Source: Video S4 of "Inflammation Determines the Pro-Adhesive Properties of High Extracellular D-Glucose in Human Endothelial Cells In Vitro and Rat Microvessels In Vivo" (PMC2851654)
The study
The authors ask how raised extracellular D-glucose and the pro-inflammatory cytokine IL-1β, separately and together, affect interactions between leukocytes and endothelium, using cultured human umbilical vein endothelial cells (HUVEC) and rat mesenteric venules.

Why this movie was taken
It is one of four flow-chamber movies, one per condition (5.5 or 22 mmol/L D-glucose, each with or without IL-1β). Here a confluent HUVEC monolayer on a glass coverslip was kept for 18 h in 22 mmol/L D-glucose plus IL-1β (5 ng/mL). HL60 leukocytes (1.5×10^6 cells/mL) were then drawn across it for 2 min at 37°C in a parallel plate chamber (0.26 mL/min, shear stress 0.5 dynes/cm2). Phase contrast, x200, no fluorescent marker, single panel. Fields were recorded for 10 s each; the first and last frames appear to show different fields. Frame interval, flow direction and scale bar are not given. The text at top and bottom is a video codec label.

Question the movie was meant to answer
How do HL60 leukocytes behave under flow over HUVEC given this treatment, and do any adhere to the monolayer?

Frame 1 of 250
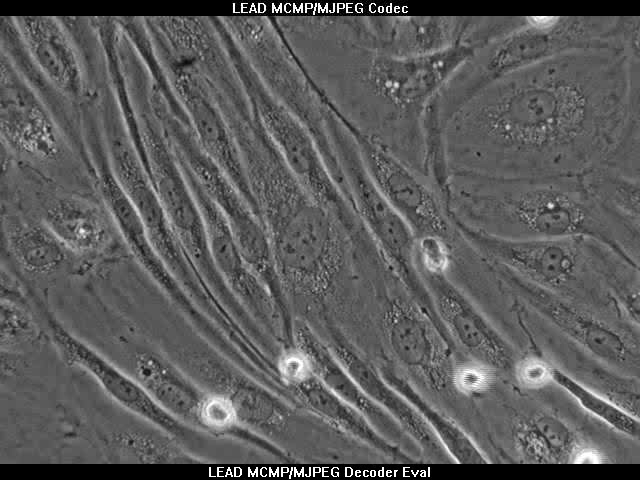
The endothelium here is a HUVEC monolayer, a stand-in for the venular wall where leukocytes leave the blood. In other work, IL-1β acts through NF-κB to make endothelium display E-selectin, VCAM-1 and ICAM-1. Selectin bonds form and break fast enough to let a leukocyte roll, while integrins binding VCAM-1 or ICAM-1, once activated, can hold it still. At 18 h the roles are less clear-cut: in static HUVEC given one dose of IL-1β, E-selectin peaks near 4 h and is close to baseline by 16 h (PMC3286450), and α4β1 integrin on VCAM-1 can itself support rolling without activation (PMC3410440). High glucose may add to capture by oxidative stress or PKC signalling, and the experiment asks whether the two stimuli together make the surface capture HL60 cells at 0.5 dynes/cm2, a low, venule-like shear. None of these molecules is labelled, so only cell behaviour can report on them.

The endothelial cells lie flat with clear nuclei and granular perinuclear cytoplasm; many are drawn out into parallel spindles beside broad polygonal neighbours, a mixture that cannot be pinned on the treatment without a control. About half a dozen HL60 cells, round and phase-bright, are already at or near this surface. One is smeared into comb-like edges by interlacing, so it was travelling during the exposure, whereas several others are sharp and are probably slow or arrested. Another, less rounded with a weaker halo, may be deforming against the endothelium. A single frame cannot separate rolling from firm adhesion.

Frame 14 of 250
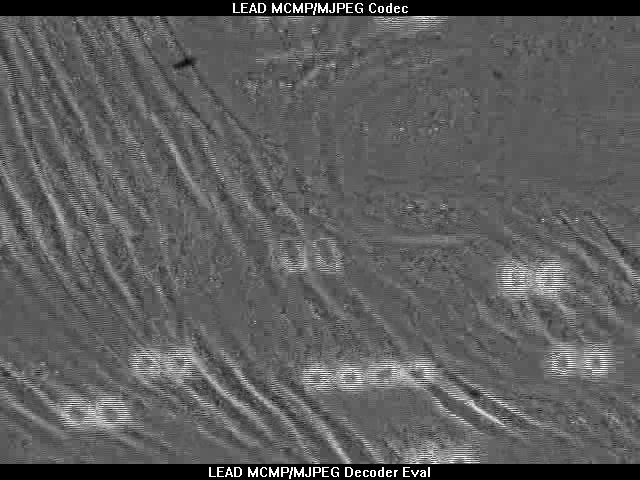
Two modes of attachment to the endothelium are separating. The HL60 cell that was smeared earlier moves by roughly a quarter of its diameter, then sharpens and only creeps against the endothelial nucleus beside it. Its rounded neighbour and one cell on the spindle bundle drift more slowly the same way, presumably downstream. This unequal, halting travel fits rolling, in which new bonds, to a selectin or perhaps VCAM-1, form at the front as loaded ones break at the rear.

The less rounded cell and a round one on the opposite side of the bundle keep their spacing and their place on the monolayer, so they are held for this interval. Integrin bonds to VCAM-1 or ICAM-1 could do that, but a longer-lived selectin tether is not excluded. The held cell's irregular shape suggests it has flattened onto the endothelium.

By the end the stage is moving to a new field, so each leukocyte appears twice without dividing. The bound cells shift with the endothelium, and two more come into view.

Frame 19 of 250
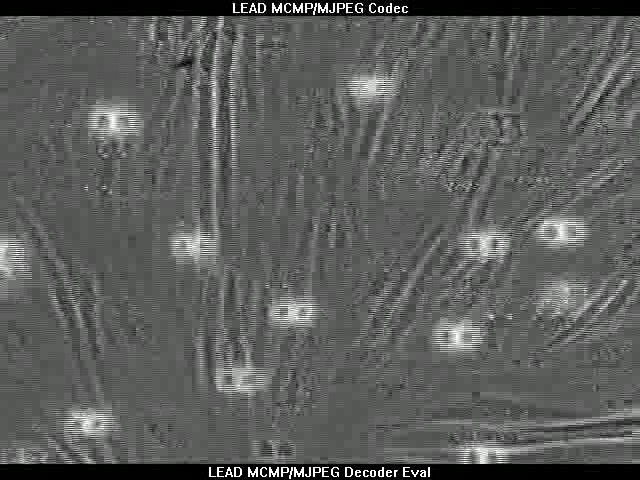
The endothelium is holding HL60 cells across a wide stretch of the monolayer. As the stage carries the view along, each leukocyte travels with the endothelial cell beneath it. The pair of round cells beyond the spindle bundle keep almost the same spacing, and the four around the next, more upright bundle arrive in the new field in the same arrangement. Cells carried freely by the flow should have slipped past their bound neighbours. A slow roller would not, so this shows attachment but not firm arrest.

About ten bright leukocytes now lie scattered over spindle and broad endothelial cells, so capture is not confined to one patch or cell shape. This fits the widespread adhesion-molecule display expected after 18 h of IL-1β, but glucose's share needs the other conditions. One fainter, granular cell lacks the usual halo; it may be spreading, or merely out of focus. The doubled outlines are narrowing as the stage slows.

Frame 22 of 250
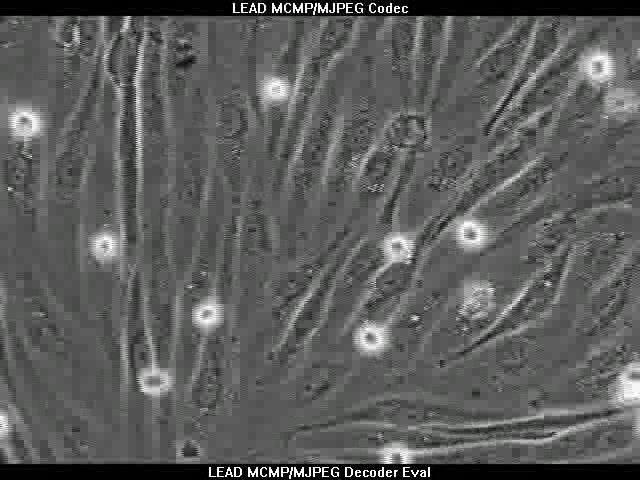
The endothelium keeps its captured HL60 cells in place as the stage settles, and every leukocyte that remains in view, about ten, holds the same position over the endothelium beneath it to within a fraction of its diameter. With doubling gone, each has a single sharp outline, so none is moving fast. Over so short an interval, firm arrest and slow rolling both still fit.

Most HL60 cells remain round with a strong halo, meaning they stand tall in the flow on what is probably a small contact area. The one at the end of the upright spindle bundle is oval, perhaps pressed or stretched against that endothelial cell. The granular, halo-free cell now shows crisp texture while its neighbours are in focus, so blur no longer explains it well. It has probably flattened, as leukocytes do when integrin bonds spread their contact, though a loosening endothelial cell is possible. A second pale cell beside a bright one looks similar.

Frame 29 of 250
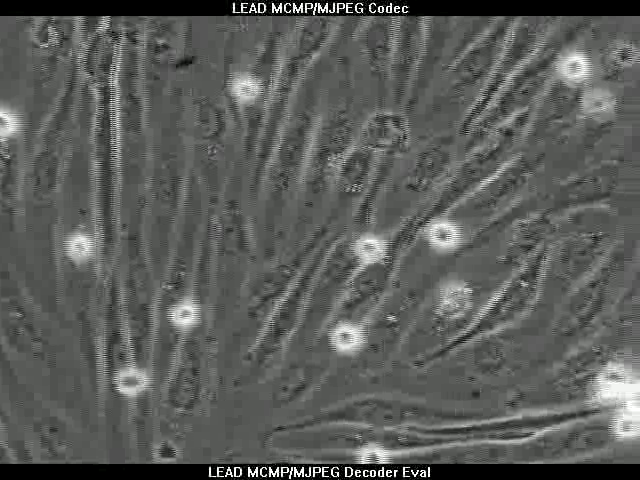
The monolayer is now sorting its captured HL60 cells into slow rollers and held cells. As the stage starts to move again, most leukocytes shift with the endothelium beneath them, but three gain on it, all in the same direction: the one near the upper spindles by almost half a diameter, and the two nearest the central branching cells by a much smaller step. The upper one creeps gradually, which fits short-lived bonds, to a selectin or perhaps VCAM-1, turning over under shear.

The oval cell on the upright bundle and several round cells keep their place. They sit among the rollers in the same flow, so their bonds are probably stronger or more numerous, as with activated integrins, though a paused roller could look the same. The granular cell also stays put, consistent with spreading, but a loosening endothelial cell would do so too.

A tight cluster of bright cells is coming into view. Bound leukocytes may be catching others there, or the cells may have arrived as a clump.

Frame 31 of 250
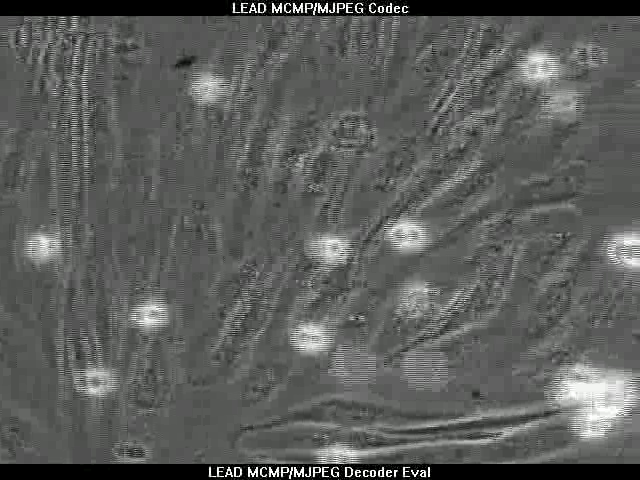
The endothelium is exposed to a third class of leukocyte here: an HL60 cell carried past without binding. Two pale discs appear over the monolayer near the cluster, then move together toward the upright spindle bundle by several cell diameters in one frame. Their separation is about half that step, so they are most likely one fast cell recorded twice by interlaced video, not a pair. It outruns the stage shift and shows no sign of slowing, which gives the flow direction. Its faint, unfocused look suggests that it travels above the surface, probably too high for its selectin ligands to reach the endothelium, so its passage does not mean that the surface is unreceptive.

Beside it, the bound HL60 cells, including the granular one, keep pace with the endothelium beneath them. The three suspected rollers gain almost nothing, so they are pausing or the earlier creep was overstated. The cluster also moves with the monolayer, so it is attached, though how it formed is still unseen.

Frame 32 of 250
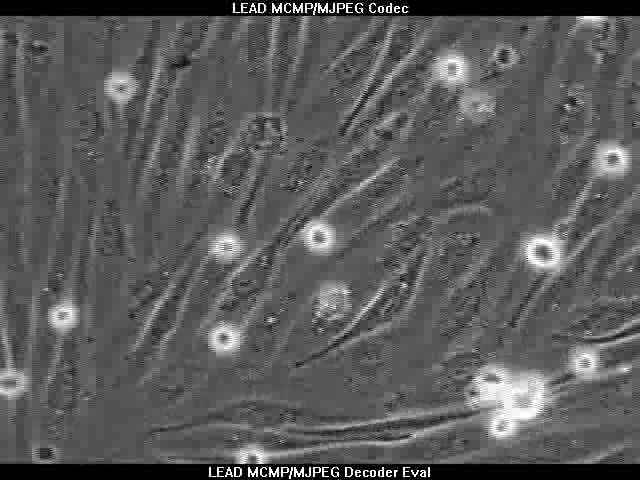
The endothelium is holding both single HL60 cells and a multicellular cluster. With the motion blur gone, the cluster resolves into at least three leukocytes, two with distinct rings and one larger and more diffuse that probably rides above the endothelium on its neighbours. A captured leukocyte can snag others through PSGL-1 and L-selectin, but no cell is seen joining, so a clump that landed whole remains possible.

As the stage advances, almost every bound leukocyte, including the oval cell, the granular cell and the cluster, shifts with the monolayer, so at this shear their bonds hold. One suspected roller near the central branching cells seems to gain up to half a diameter downstream. That supports rolling, though smearing in the earlier frame makes the distance uncertain. The other two stay level with the endothelium, weakening the case for them.

The pale passing cell is no longer visible, consistent with no capture. Three more bright cells enter, extending capture across the monolayer.

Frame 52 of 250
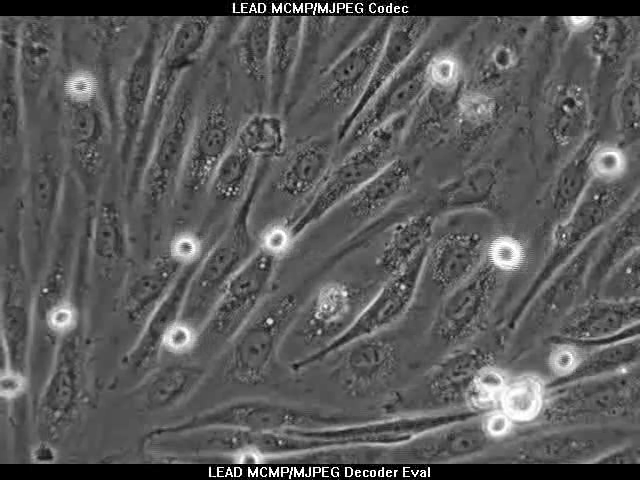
The endothelium is now clearly supporting stop-and-go rolling. With the monolayer stationary, five HL60 cells each advance by a little over one diameter in the direction of the passing cell. The one by the central branching cells creeps almost throughout, while the uppermost and the larger one beyond the granular cell barely move, then let go late. That rhythm fits a few short-lived bonds, which pause the cell until the last rear bond breaks; E-selectin is the usual partner, but VCAM-1 could also serve after 18 h of IL-1β. The larger one goes from slightly oval to round as it advances, perhaps relaxing from a tether. Several speed up together near the end, so a small flow surge may contribute.

The oval cell, the granular cell, the cluster and another round cell stay put in the same flow, which strengthens the case for firmer adhesion, probably through integrins. A few others creep by less than a diameter. My doubts about rolling during stage movement were misplaced, and some cells I called held were paused rollers.

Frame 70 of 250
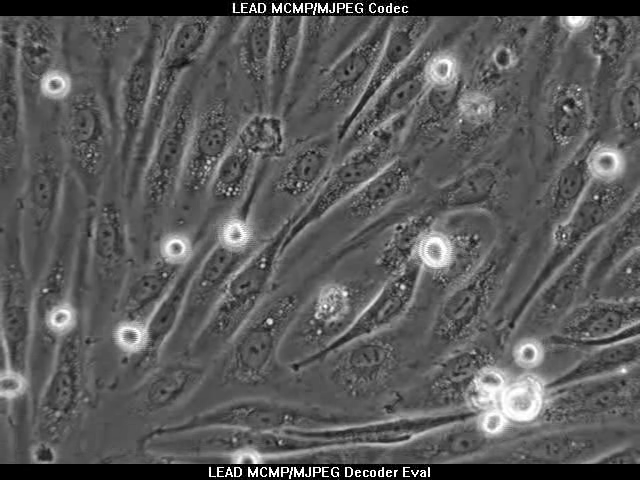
The endothelium keeps its rollers bound while they travel, and each now runs to its own timetable. The larger HL60 cell beyond the granular one covers about two diameters, crossing one endothelial cell to its far margin, so the adhesive surface extends across that cell. The one low on the spindle bundle advances early and then slows to a creep. The cell at the branching junction barely moves, then releases late by over a diameter. This staggering weakens the flow surge I suggested earlier and favours chance breakage of a few bonds under each cell, on selectin or VCAM-1.

A single HL60 cell creeps downstream toward the cluster, slowing as it nears, but a gap remains. It may be meeting stronger bonds or flow disturbed by the cluster; capture by those cells is not shown.

The oval cell, both granular cells and several round ones stay put, which fits firm adhesion, though the round ones could be rollers in a long pause. The cluster's main body also holds, though its small outer cell shifts slightly.

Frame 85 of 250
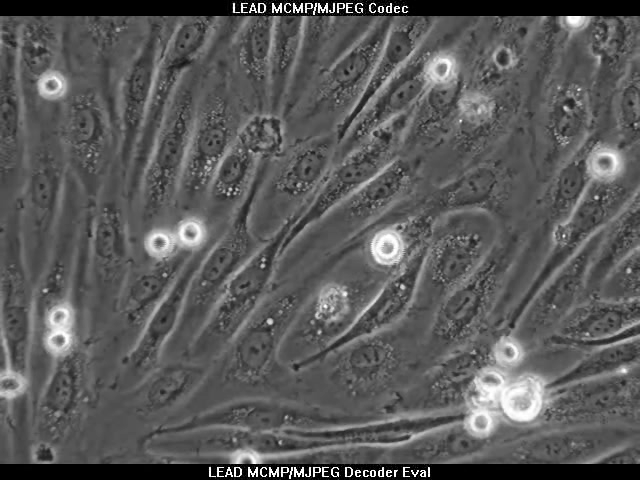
The endothelium lets its rollers pass from cell to cell. The larger HL60 cell leaves the margin it had reached and crosses onto the neighbouring endothelial cell, creeping, lurching by most of a diameter, then slowing again. Such a lurch is expected when the last loaded bond breaks and new bonds catch the cell downstream. The cell at the branching junction advances more evenly, by over one and a half diameters, and nearly catches a slower roller.

The roller low on the spindle bundle travels fastest at first, then slows sharply on meeting a nearly stationary HL60 cell and edges along its side. PSGL-1 and L-selectin contact between leukocytes could brake it, as could the neighbour's flow shadow or stickier endothelium; this is contact, not proven capture.

The cell approaching the cluster from upstream closes most of the remaining gap and slows beside it. On the opposite side, the cluster's own small outer cell moves half a diameter downstream while the main body holds, so it is bound less firmly than its companions. The granular cells and several round ones remain held.

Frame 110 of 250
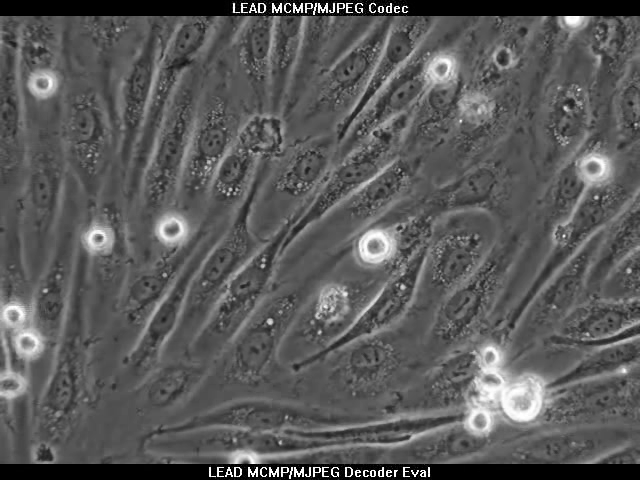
The endothelium keeps both contacting HL60 cells rolling, so their contact did not capture either one. First the cell nearer the oval cell's bundle moves ahead, then its partner, until now almost fixed, lets go, draws level and overtakes, finishing nearly two diameters downstream to the other's one and a quarter. This leapfrogging suggests that each cell is governed mainly by its own short-lived bonds. The nearly stationary partner was therefore a roller in a long pause.

The other close pair separates: its leader lurches, slows, then lurches again to gain over two diameters, while the follower gains less than one. The larger roller has slowed to less than half a diameter.

At the cluster, the single HL60 cell that rolled in from upstream touches the main body and slides about three-quarters of a diameter along it, mostly in one short step. It may be rolling on endothelium, on its new neighbours, or both. The cluster's own small cell, on the other side, hardly moves, and the main body and both granular cells hold. A faint smear crosses the lower monolayer and is then gone, probably another unbound leukocyte in the flow.

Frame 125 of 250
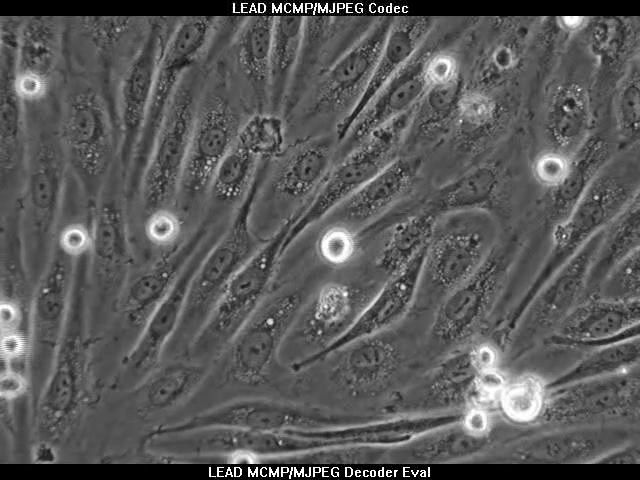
The endothelium continues to hold its rollers through stop-and-go cycles. The larger HL60 cell sits almost still, then lurches by about one diameter and slows again. Its ring becomes narrower and brighter as it lurches, perhaps because the cell turns or lifts when a rear tether gives way. The round cell farthest upstream, which had crept by less than a diameter since this field settled, now breaks loose, travels about one and a half diameters in the first part of the interval and then stops. A bond set that held for a long time can therefore still fail. Its stop could be fresh short-lived bonds or the start of integrin arrest; only its later behaviour can separate these.

The larger cell, the leader of the separated pair and the uppermost cell all speed up at about the same time, so a small flow surge may have helped, but the upstream cell's stop shows that local bonds still matter. The contacting pair creeps on past the held oval cell. Both granular cells and the cluster's main body stay anchored, and the visiting cell at the cluster only creeps.

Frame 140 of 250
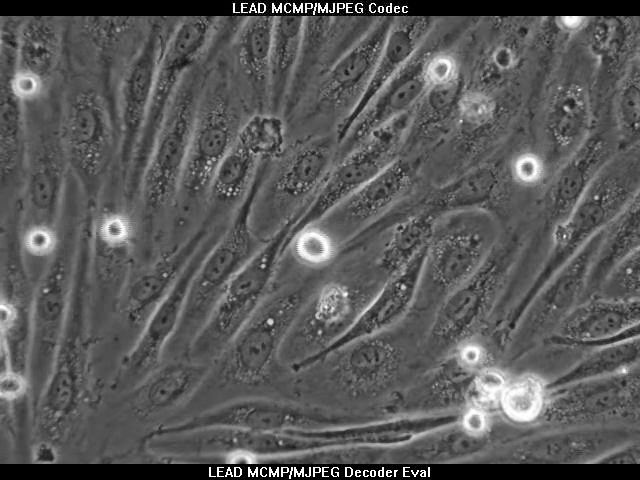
The endothelium has not arrested the upstream HL60 cell after all: it creeps, then lurches late and ends most of a diameter downstream. Its stop was therefore a pause, probably on short-lived bonds, rather than the start of lasting integrin adhesion.

The separated pair shows how independent these cycles are. The follower sits still, lurches, then slows, gaining over one and a half diameters. The leader holds until after that lurch and then speeds up, gaining slightly less. The follower's ring becomes lopsided as it slows, perhaps because the cell is turning over. The larger roller also releases late, but the uppermost cell barely moves, so a shared flow surge cannot explain everything.

At the cluster, the HL60 cell that rolled in from upstream and slid along the main body moves on by about two-thirds of a diameter, and a gap opens behind it. Contact with the cluster slowed or accompanied it without capturing it, which favours rolling on endothelium. The cluster's own small cell stays on the other side, almost still. One of the contacting pair leaves the view downstream, while the oval cell, both granular cells and the main cluster stay held.

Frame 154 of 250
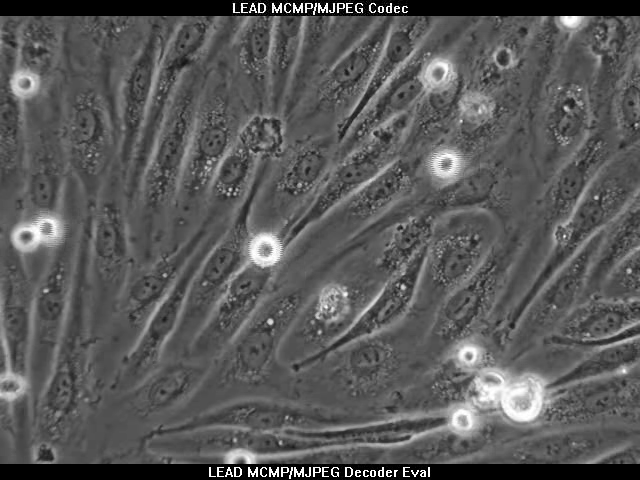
The endothelium still brakes its rollers through repeated catch and release, now with longer runs. The upstream HL60 cell lurches, stops sharply, then releases again, gaining nearly three diameters. The follower of the separated pair keeps similar time, gaining over two and catching the leader, which creeps about half a diameter. The synchrony revives a flow surge as a contributor, but the leader's slow creep shows that local bonds still set each cell's response. The two now touch or overlap; capture of one by the other is not shown.

The larger roller instead speeds up progressively over more than one diameter, perhaps as its rear bonds fail faster than new ones form.

An unbound cell sweeps across the lower monolayer at roughly five diameters per frame, far faster than even the lurching rollers, so these probably remain tethered or close to the surface. The cluster now begins to lose its own small outer cell, which moves half a diameter and opens a gap from the main body, while the visitor that had brushed past on the other side pauses. The cluster's main body, both granular cells and the oval cell remain held.

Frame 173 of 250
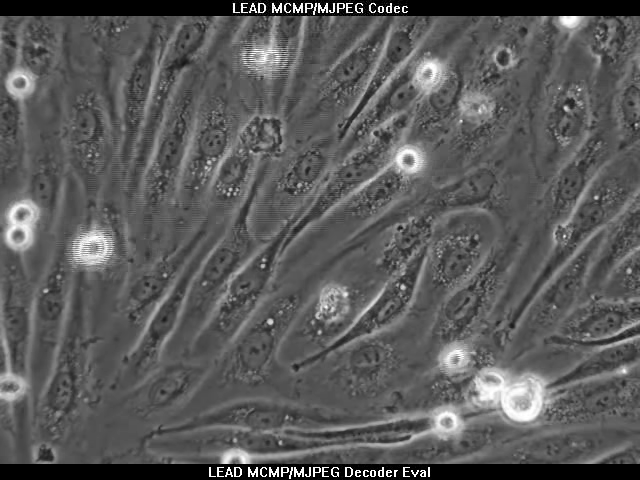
The endothelium almost loses its larger HL60 roller, then partly recaptures it. The cell creeps at first, then runs, slows sharply and runs again, crossing several endothelial cells and gaining about five diameters in all, its longest run so far. At about half a diameter per frame it is still far slower than the unbound cell seen earlier, so it probably skims the surface between brief bonds.

A blurred newcomer passes the upper endothelium at a little over one diameter per frame without pausing. It is probably travelling near the wall, but shows no capture.

The endothelium also starts to let go of a long-held cell: the round one beside the paler granular cell, almost fixed since this field settled, moves off by a third of a diameter at the end. Its hold looked like firm adhesion but was not lasting.

The follower of the separated pair swings around its leader until they sit side by side, while the leader barely advances. This deflection supports real contact between them, though not necessarily adhesion. The upstream roller creeps, pauses and releases late. The two small cells beside the cluster each creep about half a diameter, while its main body, both granular cells and the oval cell remain held.

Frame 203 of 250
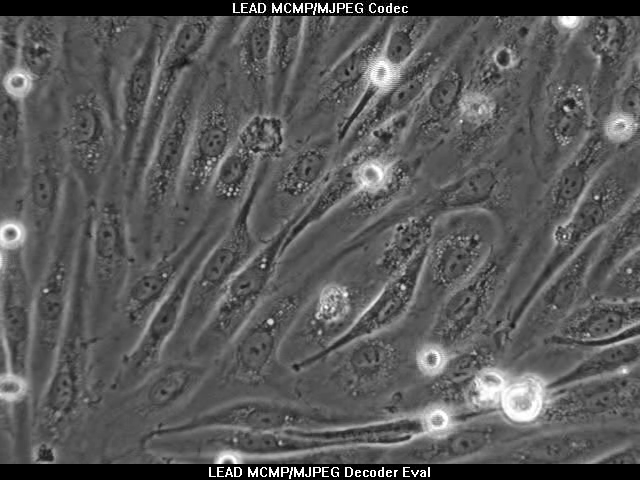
The endothelium's larger HL60 roller ends its long run at the pair of bound cells. It slows as it nears them and drops to a creep on touching the lower one, the pair's former leader. It then slides past beneath that cell and leaves the view, so the contact brakes it without capturing it. PSGL-1 and L-selectin bonds between the two could do this, though disturbed flow or stickier endothelium would also fit. The upper cell of the pair separates and leaves first, while the former leader gains only a third of a diameter, so their side-by-side contact did not bind them together.

Two upstream rollers, the established one and the newly released cell from beside the paler granular cell, each gain about one and a half diameters, early and again late; the shared timing allows for a flow surge. That newly released cell now rolls like the others, so a long hold did not mean integrin arrest. The blurred newcomer passes out of view uncaptured, and another HL60 cell enters upstream.

The visitor that had brushed past the cluster rolls nearly a diameter farther, and the cluster's own former outer cell creeps after it, both clearly detached. The cluster's main body, both granular cells and the oval cell stay held.

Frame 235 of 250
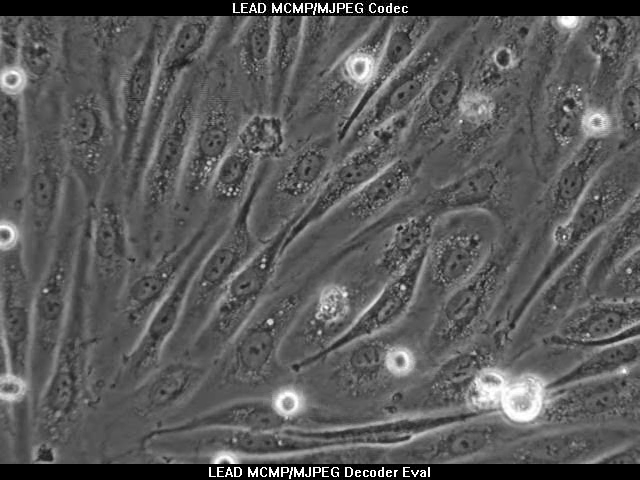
The endothelium fails to hold one of its two upstream rollers: the HL60 cell creeps, breaks away and crosses at least a dozen diameters of monolayer before leaving the view. At roughly three-quarters of a diameter per frame it is about two-thirds as fast as the earlier blurred newcomer and never pauses, so it has probably lost all lasting bonds and is being carried very close to the wall, where flow is slowest, or is slowed by fleeting contacts. A bound cell can therefore return to the flow, as expected if its hold was a few short-lived bonds.

Soon afterwards, the cluster's former outer cell, now alone on the spindle bundle, creeps, pauses, then runs, gaining over five diameters. It is sharp again at the end, perhaps re-caught. Its companion creeps steadily by over one diameter, the remaining upstream roller pauses and releases late, and the newest arrival moves early and then slows. The staggered timing favours local bond failure over a flow surge.

The cluster's main body, both granular cells and the oval cell remain held.

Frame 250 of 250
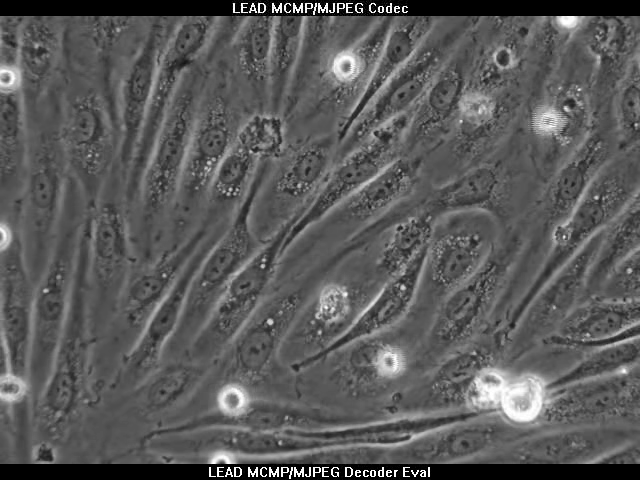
The endothelium has regained the HL60 cell that ran along the spindle bundle: it creeps, lurches by nearly a diameter, then slows to a creep again, gaining about two diameters in all. Braking without a full stop fits recapture by short-lived bonds, to a selectin or perhaps VCAM-1, rather than integrin arrest.

The farther upstream of the two upper rollers creeps almost to a halt, then releases by about a diameter. The roller ahead of it and the companion near the cluster also speed up at the end. This shared timing allows for a small flow surge, but the recaptured cell shows no matching jump.

The cluster's main body, both granular cells and the oval cell stay held, so within one flow the monolayer supports rolling, release from long holds, escape, recapture and apparently firm adhesion. Some HL60 cells therefore do adhere, but three round ones that looked held later rolled away, so short stillness is weak evidence of arrest. The molecules remain inferred, and separating glucose's contribution from IL-1β's needs the other three conditions.

